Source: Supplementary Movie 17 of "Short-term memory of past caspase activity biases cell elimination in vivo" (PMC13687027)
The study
The authors film the pupal notum of Drosophila, a single-layer epithelium on the back of the thorax, and ask what decides whether a cell with active effector caspases dies or survives. Dying cells leave the layer by extrusion: their apical area shrinks until it closes.

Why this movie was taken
To test the role of Diap1, an inhibitor of apoptosis, by depleting it with RNAi in clones beside wild-type cells. Four panels, left to right: E-cad::mKate (cell outlines); mcd4::IFP (marks the diap1 RNAi clones; unmarked cells are wild type); GC3Ai (effector caspase sensor, driven by act-lexA independently of the clones); merge (outlines magenta, GC3Ai green, clone marker apparently grey/white). Activated GC3Ai is stable, so brightness reflects accumulated activity and its rate of rise reflects current activity. Local z-projections, pupa about 24 h after pupal formation; printed clock 00:00 to 09:00 h:min, about 5 min per frame. Anterior is probably left, as in the other movies. Scale bar length not stated.

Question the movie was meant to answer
How do caspase sensor signal and cell extrusion compare inside and outside the clones over time?

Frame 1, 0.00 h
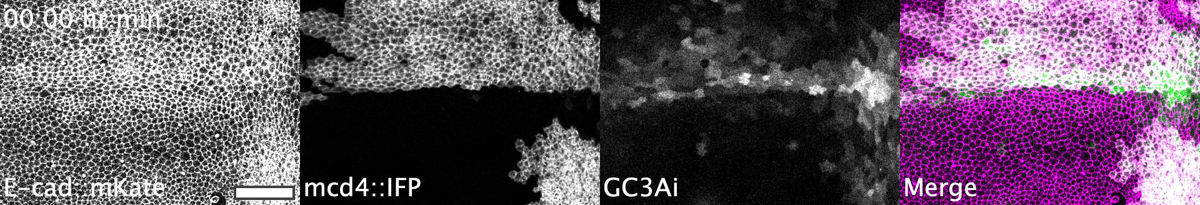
The pupal notum is a single-layer epithelium whose cells are joined by E-cadherin junctions. It removes cells by extrusion: effector caspases switch on, the cell's apex shrinks, and neighbours close over it. Diap1 normally restrains this pathway by inhibiting the initiator caspase Dronc and the effectors Drice and Dcp-1. Diap1 RNAi in the clones marked by mcd4::IFP should therefore let caspase activity rise more easily, with the unmarked wild-type cells as an internal control.

At the start, many cells of the large clone have already accumulated activated GC3Ai, while most wild-type cells across its straight border are dim: at matched distances from the border, the mutant signal is about three times the wild-type signal. That border is probably the midline, since rows of sensory organs lie on either side of it. In both genotypes signal falls away from it, and it is strong at the posterior end. In the paper's nota without clones GC3Ai also lines the midline and a posterior band, so Diap1 loss probably amplifies a normal regional pattern. About half of the brightest posterior patch is in fact unmarked cells, and much of the smaller posterior clone is still dim.

Even so, the junctional network is continuous and most GC3Ai-positive cells keep open apices, so past caspase activity has not yet led to wholesale elimination. A single frame shows accumulated activity only; its current rate, and which cells will extrude, must come from later frames.

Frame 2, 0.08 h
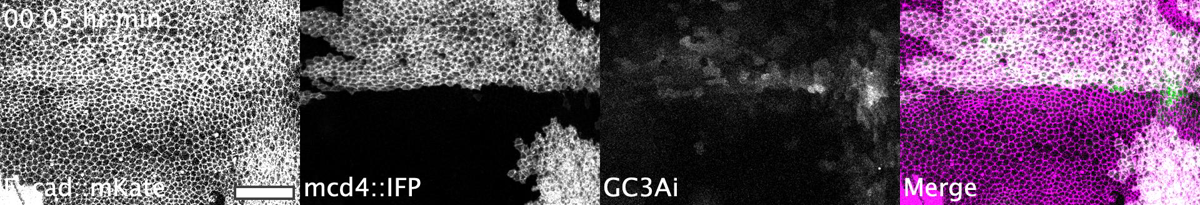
The tissue itself hardly changes in these five minutes. The E-cadherin network stays continuous, the mcd4::IFP clone borders hold their shape, and I see no cell clearly closing its apex. GC3Ai nevertheless falls sharply in mutant and wild-type cells alike, by about 40% along the clone border. Caspases switching off cannot explain this, because the activated sensor is stable and a lower rate of activity would only flatten its rise. A simultaneous drop across both genotypes, with no matching wave of extrusion, more likely comes from a change in the depth at which the cytoplasmic sensor is sampled. The loss is uneven, with some cells along the clone border fading much more than their neighbours, which uniform bleaching would not do, and the E-cadherin and mcd4::IFP signals barely move.

The spatial pattern of past activity largely survives: a few border cells and the posterior patch remain brightest, and most wild-type cells stay dim. One such frame says little about caspase rate in either genotype; a real change would have to outlast these dips.

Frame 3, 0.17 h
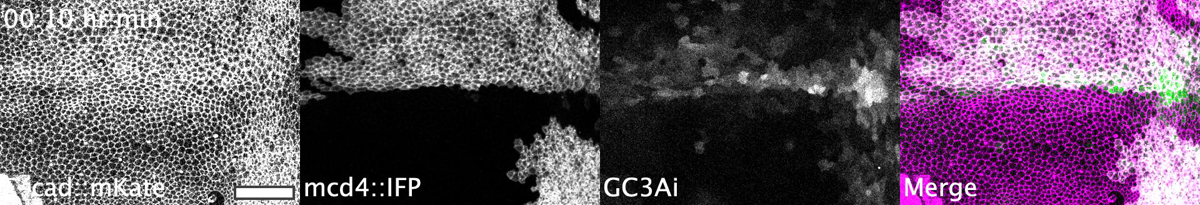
The cells along the clone border and the posterior end carry the same caspase history as before. GC3Ai brightens again in the cells that were already positive, including the compact group at the border and the larger posterior patch, and faint wild-type cells brighten too. So many cells of both genotypes are unlikely to have stepped up caspase activity together within five minutes, particularly as cleaved GC3Ai must also mature before it fluoresces. The rebound, which brings most regions back towards their opening level, therefore fits a change in sampled depth better than a burst of activation.

The posterior patch straddles the clone edge, and dimmer positive cells continue into unmarked tissue, which again suggests that regional cues add to Diap1 loss. The E-cadherin network remains continuous and I see no clear apical closure, so even the strongly positive cells are still held in the layer.

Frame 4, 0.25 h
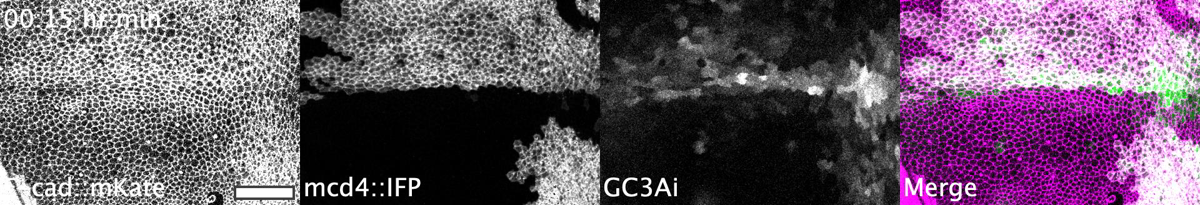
The caspase-positive cells keep their earlier pattern, and the clone has not begun a visible round of elimination. GC3Ai brightens once more in the posterior patch, along the clone border and in the faint unmarked cells between the clones, but this only returns it to about its level at the start. Because both genotypes recover together, there is no net gain over these fifteen minutes that would report a burst of caspase activity.

The small group midway along the border also regains its opening brightness and its opening contrast with the rest of the border. It faded more than its neighbours and now recovers more, as expected if sampled depth differs locally, so it need not be adding newly activated sensor.

E-cadherin junctions still enclose open apices in the strongly positive patch, and I see no clear closure. Cells with a substantial caspase history therefore remain in the epithelium, including those with reduced Diap1.

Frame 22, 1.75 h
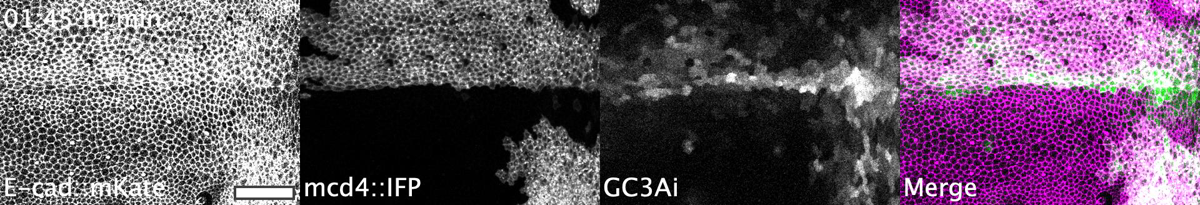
Diap1 RNAi cells in the smaller, posterior clone have switched on more caspase activity over these 90 minutes. A chain of cells inside that clone was faint and is now distinctly GC3Ai-positive, and the clone's mean signal is up by about half once its brief fluctuations are averaged out. The unmarked cells between the clones started brighter and gained only about 15%, so the new activation is mainly mutant. Some of the positive strand leading to the chain through the unmarked gap was already there at the start. Loss of Diap1 therefore probably helps these posterior cells activate caspases in a region where wild-type cells do so too.

The midway border group kept its contrast with its neighbours without a sustained surge. The posterior patch persists within a continuous E-cadherin network, and the clones keep their overall extent. Lowered Diap1 and a long caspase history have therefore not brought wholesale elimination.

In wild-type tissue, an isolated GC3Ai spot brightens and fades within minutes but remains. It does not follow any one cell's outline, and the cells over it keep open apices, so it probably lies beneath the layer, perhaps as the remains of a cell extruded earlier.

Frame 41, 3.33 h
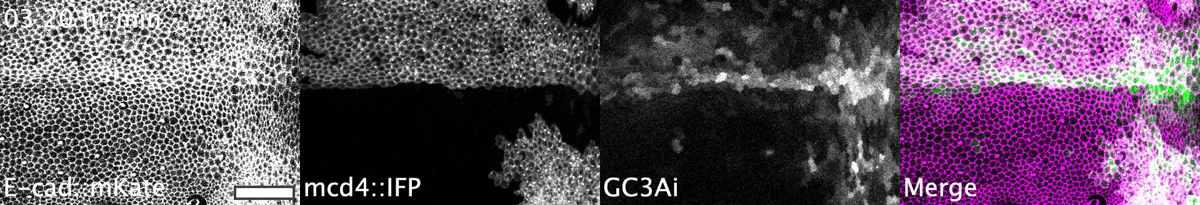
More diap1 RNAi cells are now activating caspases. In the smaller clone the GC3Ai gain continues, while the unmarked gap beside it hardly changes. Inside the large clone, a compact group away from the straight border has begun to brighten since about 2.5 h and has roughly doubled by now. A rise that outlasts many of the brief tissue-wide dips reports activation and not sampled depth.

The isolated GC3Ai spot in wild-type tissue is still present. It is dim in this frame but was bright about half an hour earlier, and it has alternated in this way for hours while drifting with the tissue. It has become more compact and brighter at its peaks, yet it overlaps the outlines of several cells whose apices stay open. It is therefore more likely a corpse or fragment under the epithelium, moving in and out of the sampled depth, than a cell seen closing its apex.

The other faint wild-type cells persist, as does most of the bright posterior patch. A bright cell at that patch's posterior edge is unmarked, so strong caspase history there does not require the RNAi. The E-cadherin network stays continuous and the clones keep their extent, so strong accumulated signal still does not mean immediate elimination.

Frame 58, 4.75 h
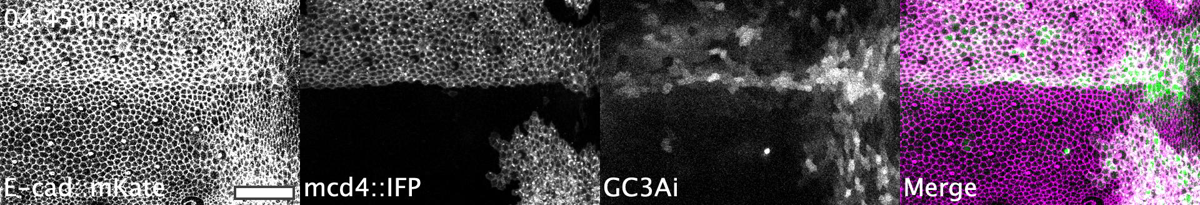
A group of diap1 RNAi cells inside the large clone, away from its straight border, has gone on activating caspases. Its GC3Ai has about doubled again since 3.33 h, in a steady climb through the tissue-wide brightness fluctuations, so ongoing local activation explains it better than sampled depth. Lower Diap1 makes such activation easier, but something local must select this group, since nearby mutant cells stay dim. Positive cells have also become more numerous in the smaller clone and at the posterior end of the large clone, whereas the unmarked gap between them shows no gain.

The condensed spot in wild-type tissue is bright again at the same place relative to the tissue. It brightens and fades sharply within minutes, as a compact corpse moving in and out of the sampled depth would. The wild-type cells above it keep open apices, so it probably already lies below the epithelium.

The bright unmarked cell at the posterior patch's edge persists without a clear sustained gain. Most positive mutant cells remain within a continuous E-cadherin network.

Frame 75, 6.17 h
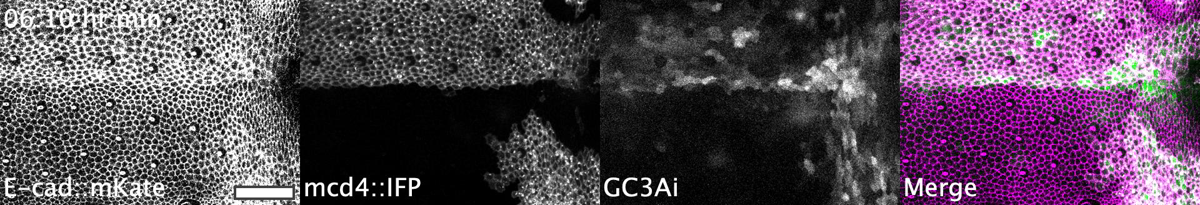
Caspase activation in the compact group inside the large clone has probably slowed. Its GC3Ai climbed until about 4.75 h and has since stayed level; because the activated sensor is stable, a plateau means little new activation while the history remains. These cells and the positive border row stay in a continuous E-cadherin network, and both clones keep their extent, so a rise lasting about two hours was not followed by prompt elimination. In the smaller clone the signal still rose until at least 5.5 h.

The condensed spot in wild-type tissue was last seen at 5.50 h, vanished within five minutes, and stays absent as overall signal fluctuates. The epithelium above it did not change, so its remains were probably cleared or carried off below the layer. Faint blurred GC3Ai patches in the wild-type area ignore cell outlines and pass close by, so they also probably lie beneath the epithelium, perhaps in hemocytes or fat body.

The posterior patch appears smaller, but E-cadherin and mcd4::IFP fade there too because the projection is missing the tissue, so this is not evidence of cell death. Posterior tissue also becomes dark and narrow in the paper's nota without clones, so a normal deepening fold may cause it.

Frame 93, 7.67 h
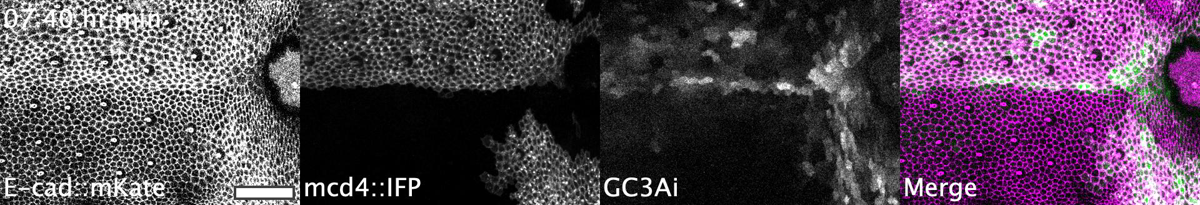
The diap1 RNAi tissue still carries its uneven caspase history without mass elimination. The compact group inside the large clone and the row along the straight border stay GC3Ai-positive while nearby mutant cells remain dim, and their junctions stay continuous. The group's signal has been level or slightly falling for about three hours, so its caspases are probably adding little now, and lowered Diap1 has been compatible with survival after a burst of activation.

A very bright GC3Ai body also moved under the lateral part of the large clone, crossing about seven cell widths in some 35 minutes around 7 h while the epithelial cells kept their places. It was probably a hemocyte, perhaps carrying debris from dead cells, and not a wave of activation in the clone.

The posterior patch was bright and extensive again before this frame, with open apices, supporting the view that its smaller area at 6.17 h did not reflect death. The hole there now is not a wound: E-cadherin outlines give way to featureless signal, and its size changes within minutes, so the projection is missing the tissue.

Wild-type tissue remains mostly dim, and its blurred patches have gone, as expected for mobile material beneath the epithelium. I see no convincing completed extrusion in either genotype.

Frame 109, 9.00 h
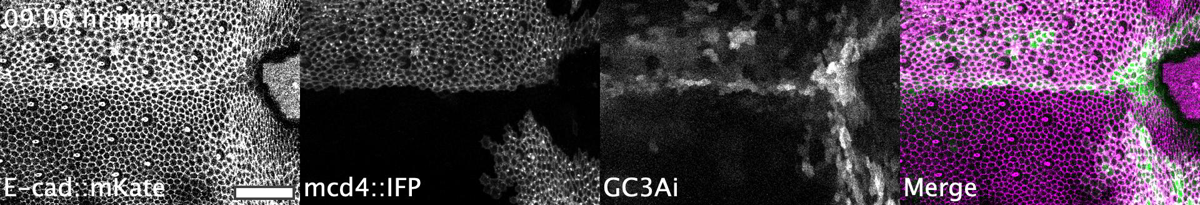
Inside the large clone, a diap1 RNAi cell is probably leaving the epithelium. Its broad, hazy E-cadherin apex was recognisable hours earlier; over the last hour or so it narrows to a point at about 8.8 h, while its neighbours stretch towards it in a star rich in E-cadherin and mcd4::IFP. This is how neighbours close over an extruding cell. The closing is slow, since notum midline extrusions usually take about 30 minutes (PMC9233712). The strongly GC3Ai-positive cells lie beside the star, and its centre is no brighter than the clone on average. If it is an extrusion, high accumulated caspase signal did not pick this cell out.

Elsewhere in the same clone, a compact GC3Ai-bright body appeared at about 8.2 h and vanished within minutes. It was probably a corpse or hemocyte passing below the layer, not a caspase burst.

The border row and the compact clone group keep their caspase history within continuous junctions. Both they and a persistent pair of wild-type cells have dimmed by about a fifth to a third since 5.5 h as E-cadherin also fades, so bleaching or depth is likelier than any loss of history. The posterior patch fluctuates along with tissue missed by the projection. Across nine hours the large clone carries more accumulated activation, yet most of its positive cells survive; these frames alone cannot compare extrusion rates.

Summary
In the notum, Diap1 restrains caspases, and cells whose caspases prevail can be extruded while E-cadherin junctions keep the layer sealed. At 0 h, many diap1 RNAi cells in the large clone had already accumulated activated GC3Ai, most strongly along the straight border (probably the midline) and posteriorly, whereas wild-type cells across that border were mostly dim; about half of the brightest posterior patch was unmarked cells. Over the first 5.5 h, GC3Ai roughly doubled in the smaller posterior clone and rose by more than half at the posterior end of the large clone, while the initially brighter unmarked gap between them gained little after 1 h. A group inside the large clone climbed from about 2.5 to 4.75 h, then levelled off and survived to 9 h. A bright spot in wild-type tissue, gone after 5.5 h, lay under open apices and was probably a corpse below the layer. Near 8.8 h, one mutant cell with modest GC3Ai closed its apex in a star of neighbours, a probable slow extrusion. Otherwise, most positive mutant cells outside the posterior region stayed within continuous junctions, so their caspase history was compatible with hours of survival. After about 6 h, the projection repeatedly missed posterior tissue, so cell fates there are uncertain.

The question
Partly. Accumulated GC3Ai is higher inside the large clone than in wild-type cells at the same distance from the border, about threefold before background is removed, throughout the movie. In the paper's nota without clones the midline and posterior band are also GC3Ai-positive, so lowered Diap1 probably amplifies a normal pattern. Much of the midline difference predates the movie, but new accumulation is also mainly mutant: averaged over the 15 to 20 minute fluctuations, the posterior parts of both clones rise while the unmarked gap between them stays nearly level after the first hour. The effect is uneven, since many mutant cells stay dim. Extrusion is poorly resolved: I found one probable mutant event, without raised GC3Ai at its centre, and no wild-type apex followed to closure. High signal without prompt loss suggests that Diap1 depletion does not force immediate elimination, but its effect on extrusion rate needs tracked counts.

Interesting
1. Regularly spaced structures with small E-cadherin-bright apices are present from the start in both genotypes, and by 6.17 h each has a conspicuous wide neighbouring cell. They are probably developing sensory organs, so lowered Diap1 seems compatible with their differentiation. Within strongly positive clone tissue they stay GC3Ai-dark, at well under half of the surrounding signal, as they do in the paper's nota without clones. They may resist caspase activation, or simply hold little sensor at the sampled depth. I am confident of the pattern, less of the cause. A sensory-lineage marker and a constitutive cytoplasmic marker would test this.

2. The positive border cells form a thinner, more continuous row by 9 h, and posterior positive cells look elongated across the body axis. Tissue deformation may therefore redistribute caspase-experienced cells and concentrate their signal without new activation. I am moderately confident of the shape change; the projection limits the posterior reading. Segmenting cells and measuring integrated GC3Ai against apical area would separate the two.

3. The group that became positive inside the large clone rose for about two hours, stopped, and stayed clustered among dim mutant cells. Shared lineage, local mechanics or a neighbour signal, such as reduced ERK activity, could select it. I am confident that it rose and persists, but the cause is a guess. Backtracking lineages, alongside an ERK reporter and laser perturbation of tension, would distinguish these.

